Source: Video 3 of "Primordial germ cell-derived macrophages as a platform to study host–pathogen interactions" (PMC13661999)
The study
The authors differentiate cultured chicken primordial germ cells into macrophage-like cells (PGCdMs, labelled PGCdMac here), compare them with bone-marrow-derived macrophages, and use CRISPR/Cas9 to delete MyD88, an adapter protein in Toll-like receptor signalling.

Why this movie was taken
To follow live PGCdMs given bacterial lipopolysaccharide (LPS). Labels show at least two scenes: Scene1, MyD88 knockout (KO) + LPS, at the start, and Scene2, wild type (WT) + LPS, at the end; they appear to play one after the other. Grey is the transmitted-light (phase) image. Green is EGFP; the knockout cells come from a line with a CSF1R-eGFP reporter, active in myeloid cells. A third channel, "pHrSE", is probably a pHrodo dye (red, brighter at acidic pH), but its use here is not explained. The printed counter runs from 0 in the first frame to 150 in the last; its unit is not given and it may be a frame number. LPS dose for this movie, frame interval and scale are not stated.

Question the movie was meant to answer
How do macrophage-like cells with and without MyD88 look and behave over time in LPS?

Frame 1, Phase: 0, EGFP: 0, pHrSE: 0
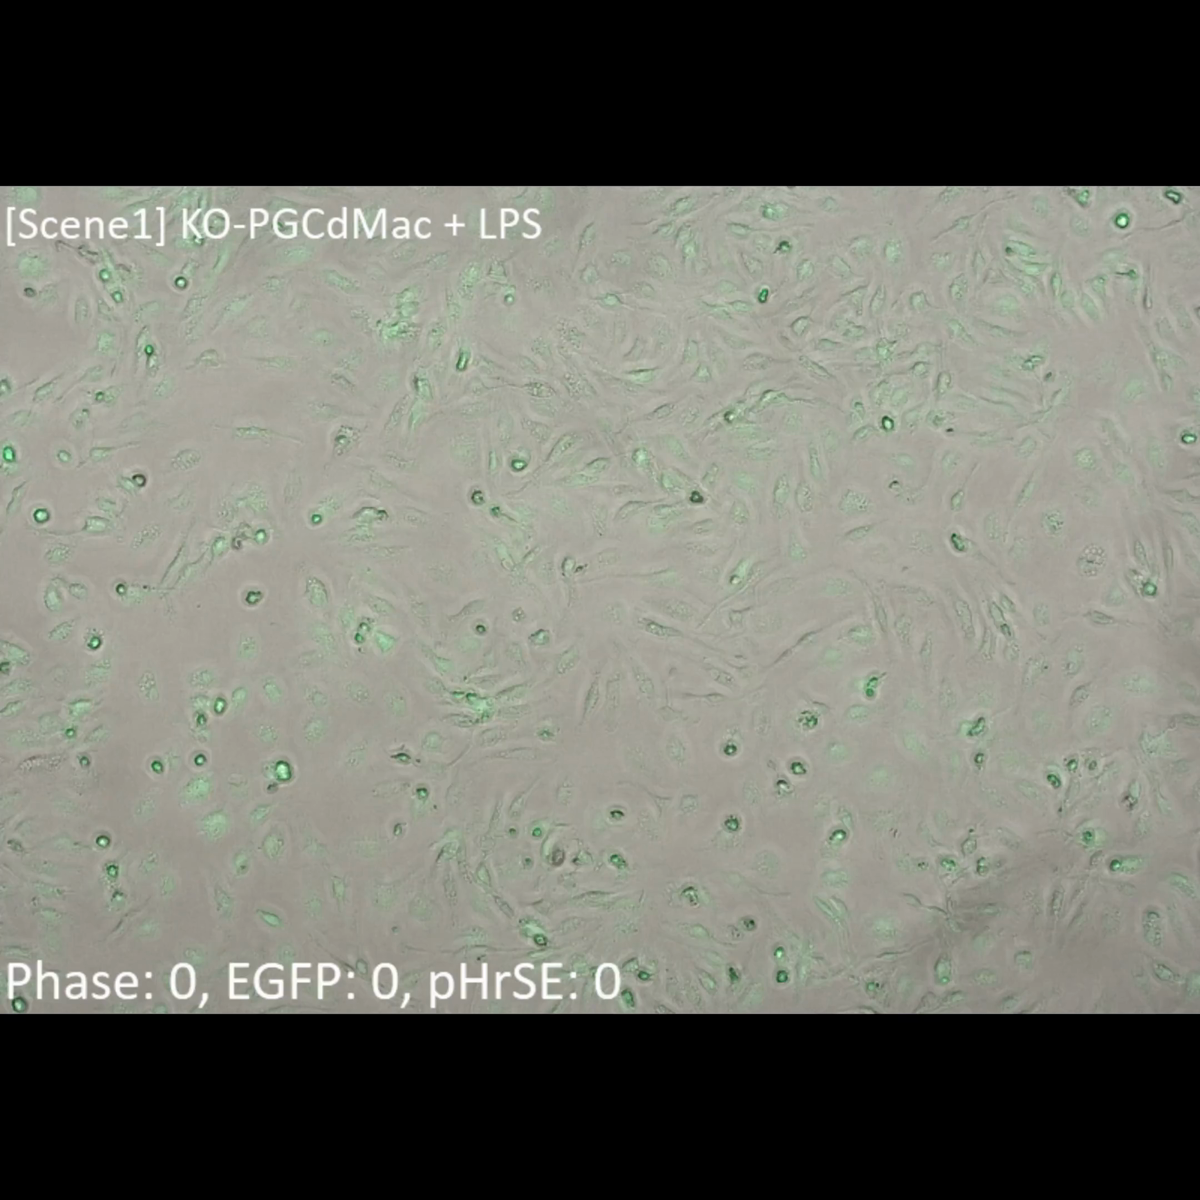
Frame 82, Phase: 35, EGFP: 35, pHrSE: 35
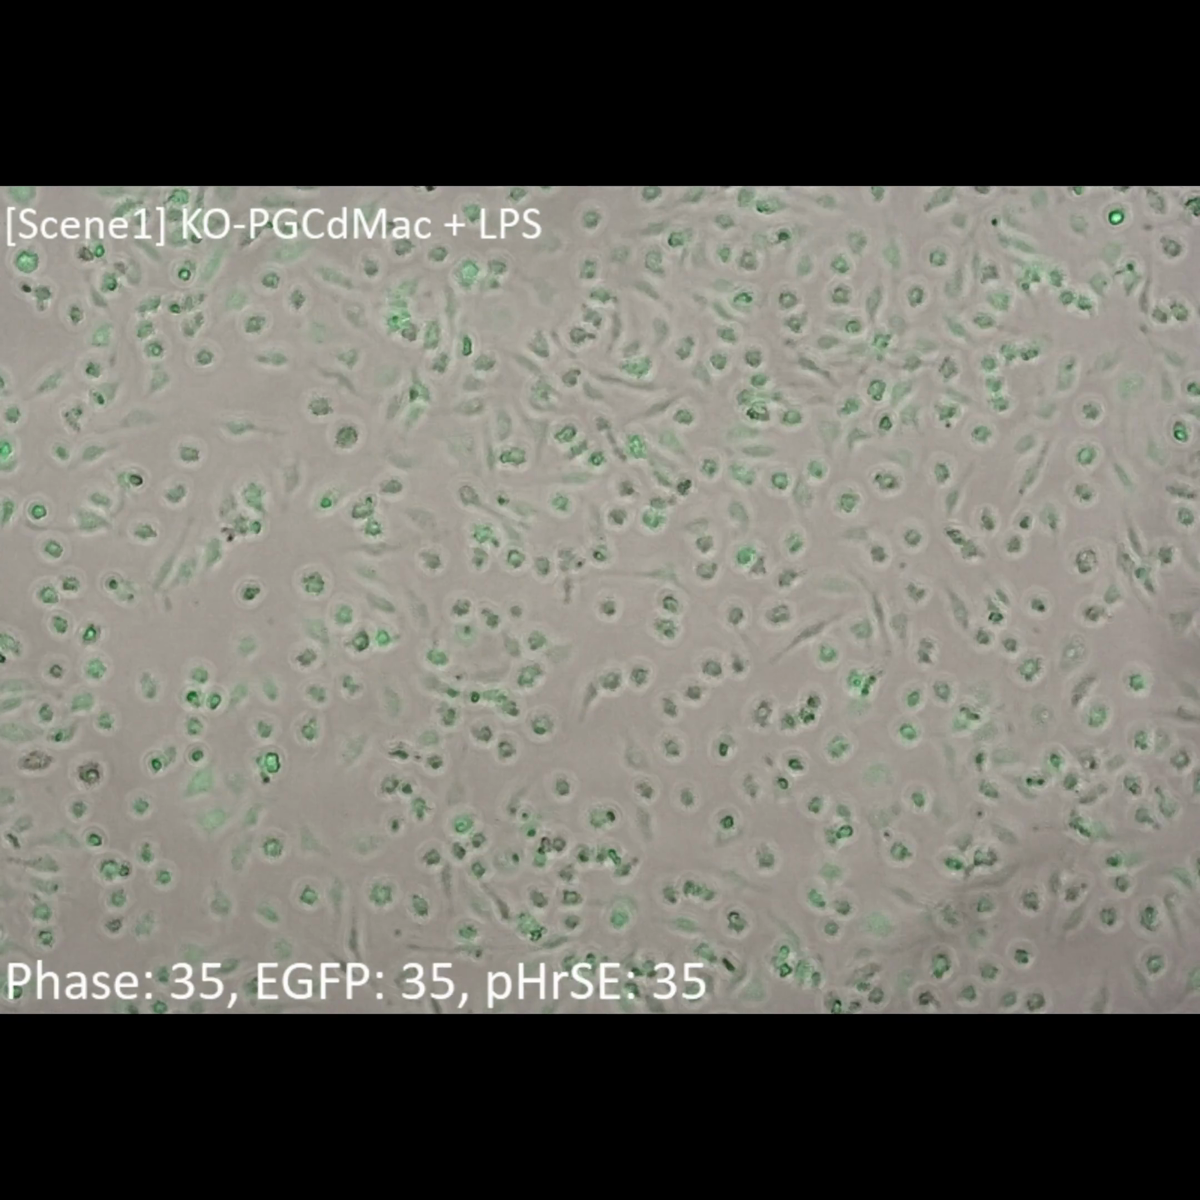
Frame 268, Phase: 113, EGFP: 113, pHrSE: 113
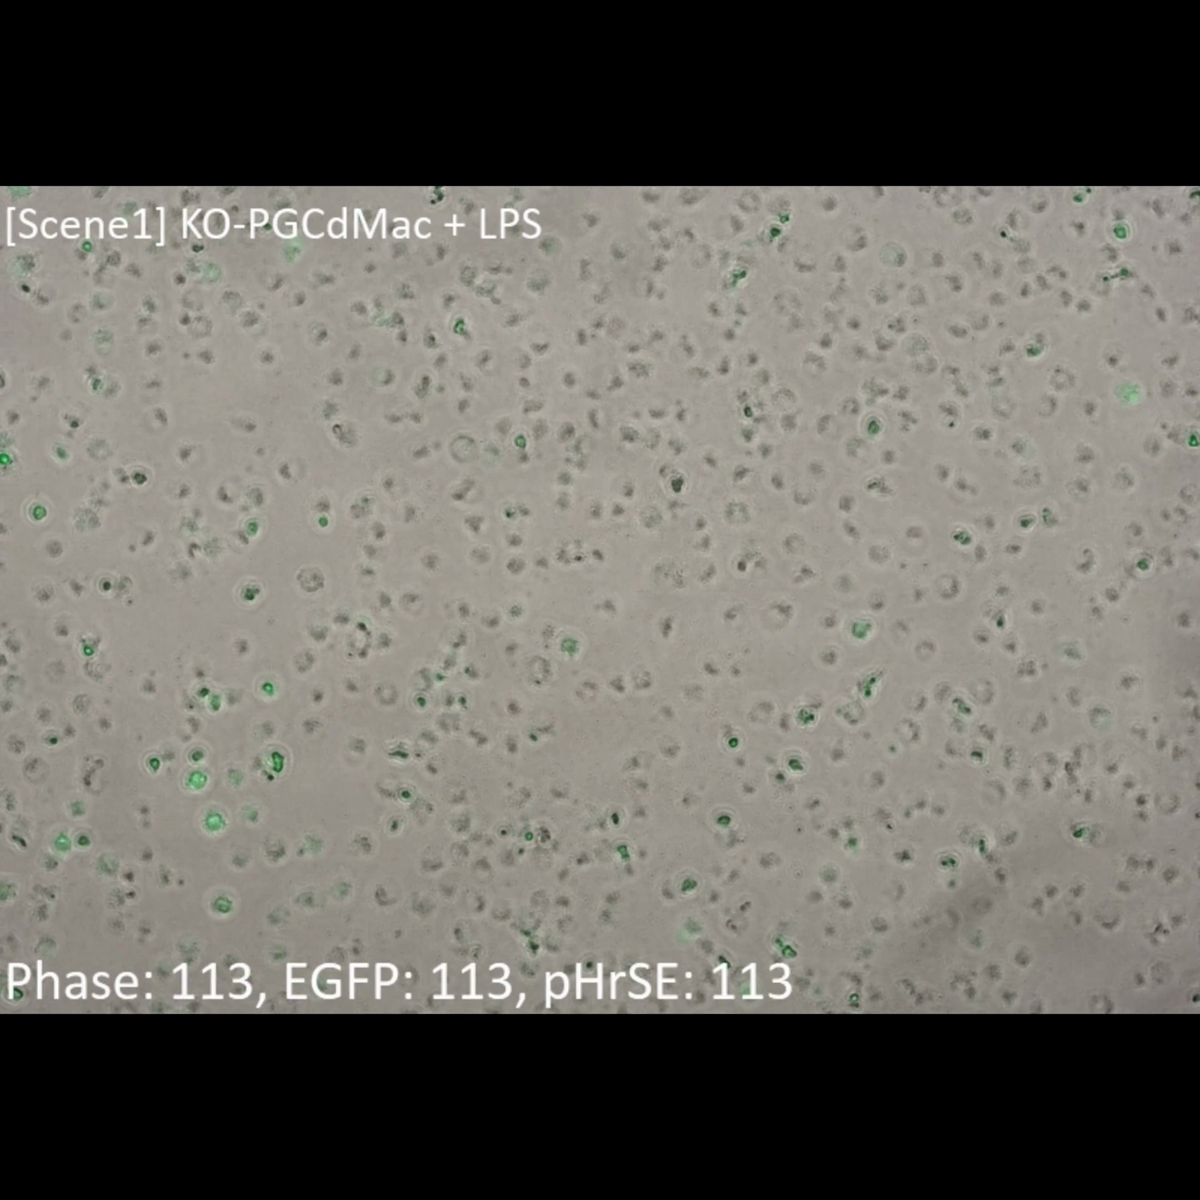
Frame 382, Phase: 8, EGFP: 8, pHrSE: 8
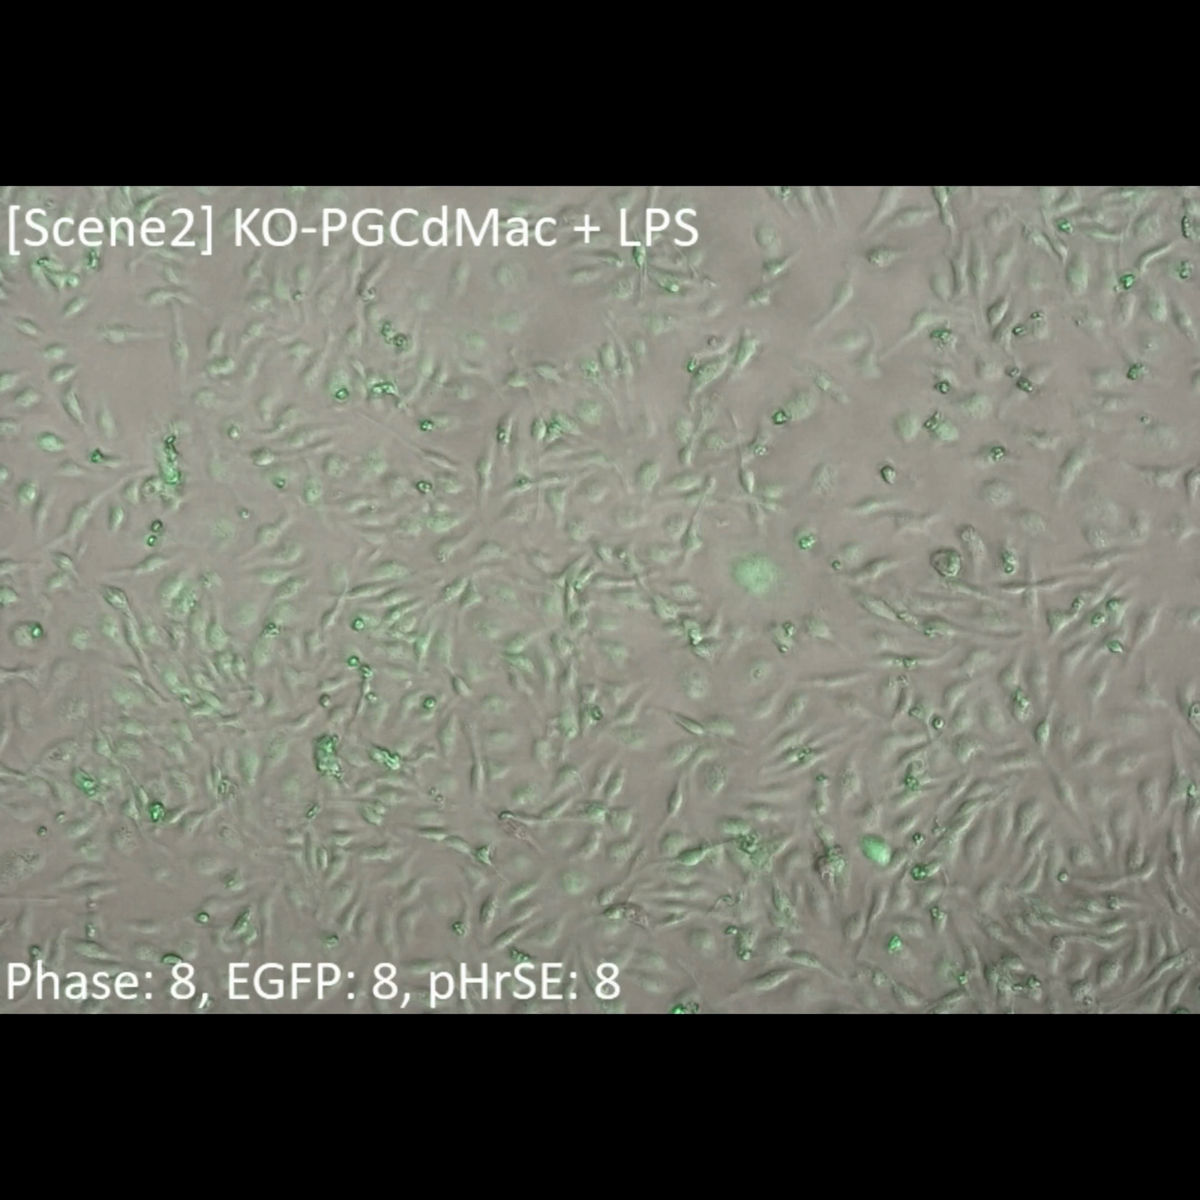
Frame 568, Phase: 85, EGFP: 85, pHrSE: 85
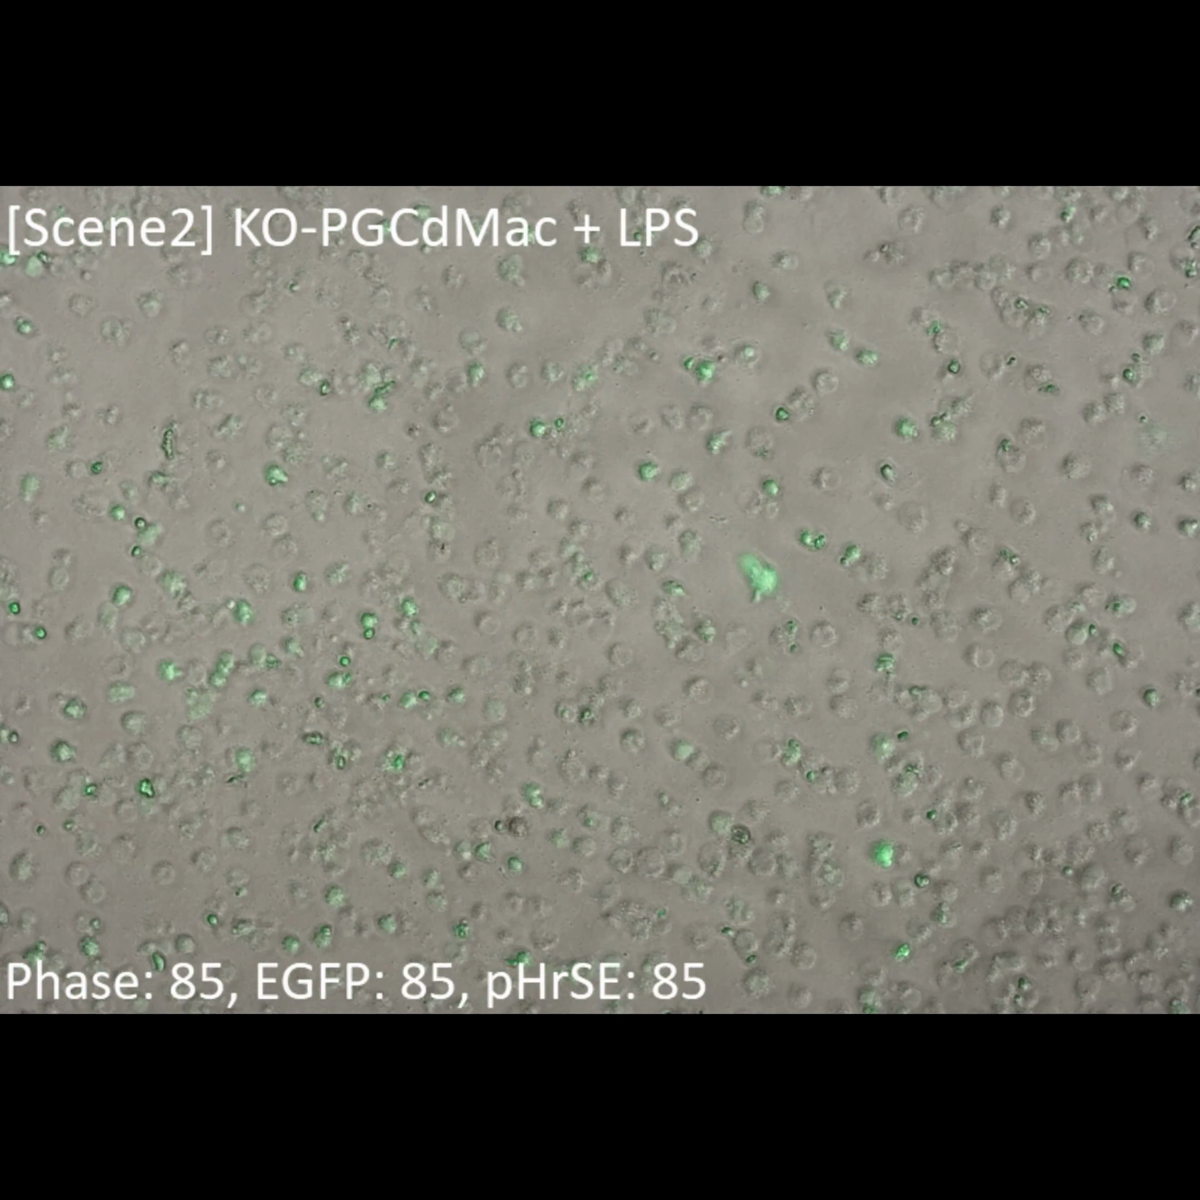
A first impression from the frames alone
Spread knockout cells round up almost together, on the same schedule in two fields, in LPS but without MyD88. Seen: both fields stay spread to about 20, are part rounded by 33-38 and almost wholly compact by 45-55, despite different cell density. Established: MyD88 carries most of the TLR4 response, and chickens are thought to lack a working TRAM-TRIF branch, so loss of MyD88 should make cells less responsive to LPS, not more fragile. Inference: LPS may act by a MyD88-independent route, unopposed by MyD88-driven survival genes, or the well or LPS preparation may carry another stress. The companion bead movie argues against imaging alone.

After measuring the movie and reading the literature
MyD88-less chicken macrophages round up, then fade, in LPS
In both filmed fields, chicken macrophage-like cells lacking MyD88 round up within a fairly narrow window after bacterial LPS and most then lose their green protein; the paper already reports this rapid death, and the movies do not show why it happens.

What the movies cannot show comes first. There is no matched untreated knockout and no reporter-matched wild type in LPS, so cause rests on the paper's own assays. I could not view its figures.

What is seen is clear. Spread knockout cells shrink into balls in both LPS fields. In a hand check, 29 of 32 randomly chosen objects did so, 28 by counter 50. Automatic timing gives medians of 32.5 (355 cells) and 37.5 (322 cells), with 10-90% spreads of 17.5. Compact EGFP blobs reach half their rise near 33-34 in both. So the two fields agree closely, while cells within a field are clustered, not simultaneous. There is no gradient and neighbour correlation is marginal.

The first note missed what follows. Of newly rounded cells with measurable EGFP, 574 of 609 lose most of it, leaving pale ghosts. Loss centres near 65-70, but is not a fixed delay after rounding: the two times correlate at only 0.28 and 0.15. EGFP also fell at many positions that were compact from the start, so bleaching or movement may contribute.

Several results cut against a simple reading. The automatic timing method also labels many moving wild-type cells 'newly compact' (185 of 262; 126 of 198), so it cannot by itself separate genotypes. Wild-type object counts stay flat and 0 of 16 hand-checked wild-type objects follow the knockout sequence, but those cells start compact, and by eye they turn spiky late. Knockout cells with yeast beads show no wave at 30-70, yet compact EGFP blobs rise later in both fields (113 to 152; 68 to 165), and also rise unexplained before 30. Beads in OptiMEM are not a no-stimulus control.

The paper already reports the main finding: rapid apoptosis of MyD88-null cells in LPS, citing this video. It reports no cleaved caspase-3 in untreated knockout cells, about 30% positive after one hour in LPS, and annexin-V data with n=2. That makes LPS the likely trigger, about 0.7.

Why they die is untested. In mouse macrophages, LPS plus TAK1 blockade kills through TRIF and caspase-8 without MyD88. Chickens are reported to lack TRAM, so that route is doubtful here; standard-grade LPS leaves contaminants open.

Beyond the paper there remains a timing distribution and the order of rounding and EGFP loss in two fields. The deciding test is untreated and LPS-treated knockout, MyD88-rescued and parental reporter cells filmed together, with ultrapure LPS and TLR4 blockade.

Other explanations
(1) Fragile KO culture, or imaging/medium stress that LPS only speeds up, about 0.2 as main cause. FOR: late rounding in 2 of 2 KO bead fields, late contraction in WT by eye, unexplained early blob rise with beads. AGAINST: bead fields are flat at 30-70; untreated KO had no caspase-3 signal in the paper. Beads are yeast particles in OptiMEM, so they are not a no-stimulus control. (2) Line or culture difference rather than MyD88, about 0.15. FOR: the movie's WT lacks EGFP and starts compact and clumped. AGAINST: three homozygous clones were made and Figure 7A's description lists GFP images for control; the filmed clone is not stated. (3) Contaminant in LPS, about 0.2, overlapping the main explanation. FOR: standard Sigma L2880. AGAINST: nothing specific. (4) Focus, drift or bleaching as the whole effect, below 0.03 for rounding. FOR: early refocus in field 1; EGFP also falls at initially compact positions. AGAINST: shapes change directly in 29 of 32 hand-checked objects. Bleaching may add to the EGFP fall.

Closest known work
PMC13661999 (opened; the source): same cells, treatment and death. Left as new: only the timing distribution, the rounding-then-EGFP-loss order, and late rounding with beads. PMC7782486 (opened, passages): mouse BMDMs in LPS plus TAK1 inhibitor 5z7 die via TRIF-FADD-RIPK1-caspase-8 independently of MyD88; same principle of TLR4 death when survival signalling is blocked; differs in species and in needing an inhibitor. PMC11788365 (opened, passages): chickens lack TRAM orthologs, making a TLR4-TRAM-TRIF route doubtful. PMC6043800 (opened, passages): cites Keestra & van Putten 2008 on selective MyD88 use by chicken TLR4/MD-2; that paper was not opened. Kawai 1999, cited by the source as the mouse contrast, was not opened. Searches found no other report of LPS death in MyD88-null chicken macrophages.

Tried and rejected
A fixed 32-unit per-cell rounding-to-EGFP-loss delay: dropped, correlations only 0.28 and 0.15. The per-cell timing method as proof of WT/KO difference: dropped, it gives 185/262 and 126/198 false 'newly compact' in WT. Abrupt membrane rupture: narrowed to EGFP loss; no membrane dye was used in the movie. Area fraction and raw phase-object count as clocks: rejected, field 1 refocuses early and field 2 starts high. Travelling or bystander wave: no gradient, neighbour signal marginal. Red/phase counts with beads: rejected, beads mimic small cells. Checks failed and were rerun.

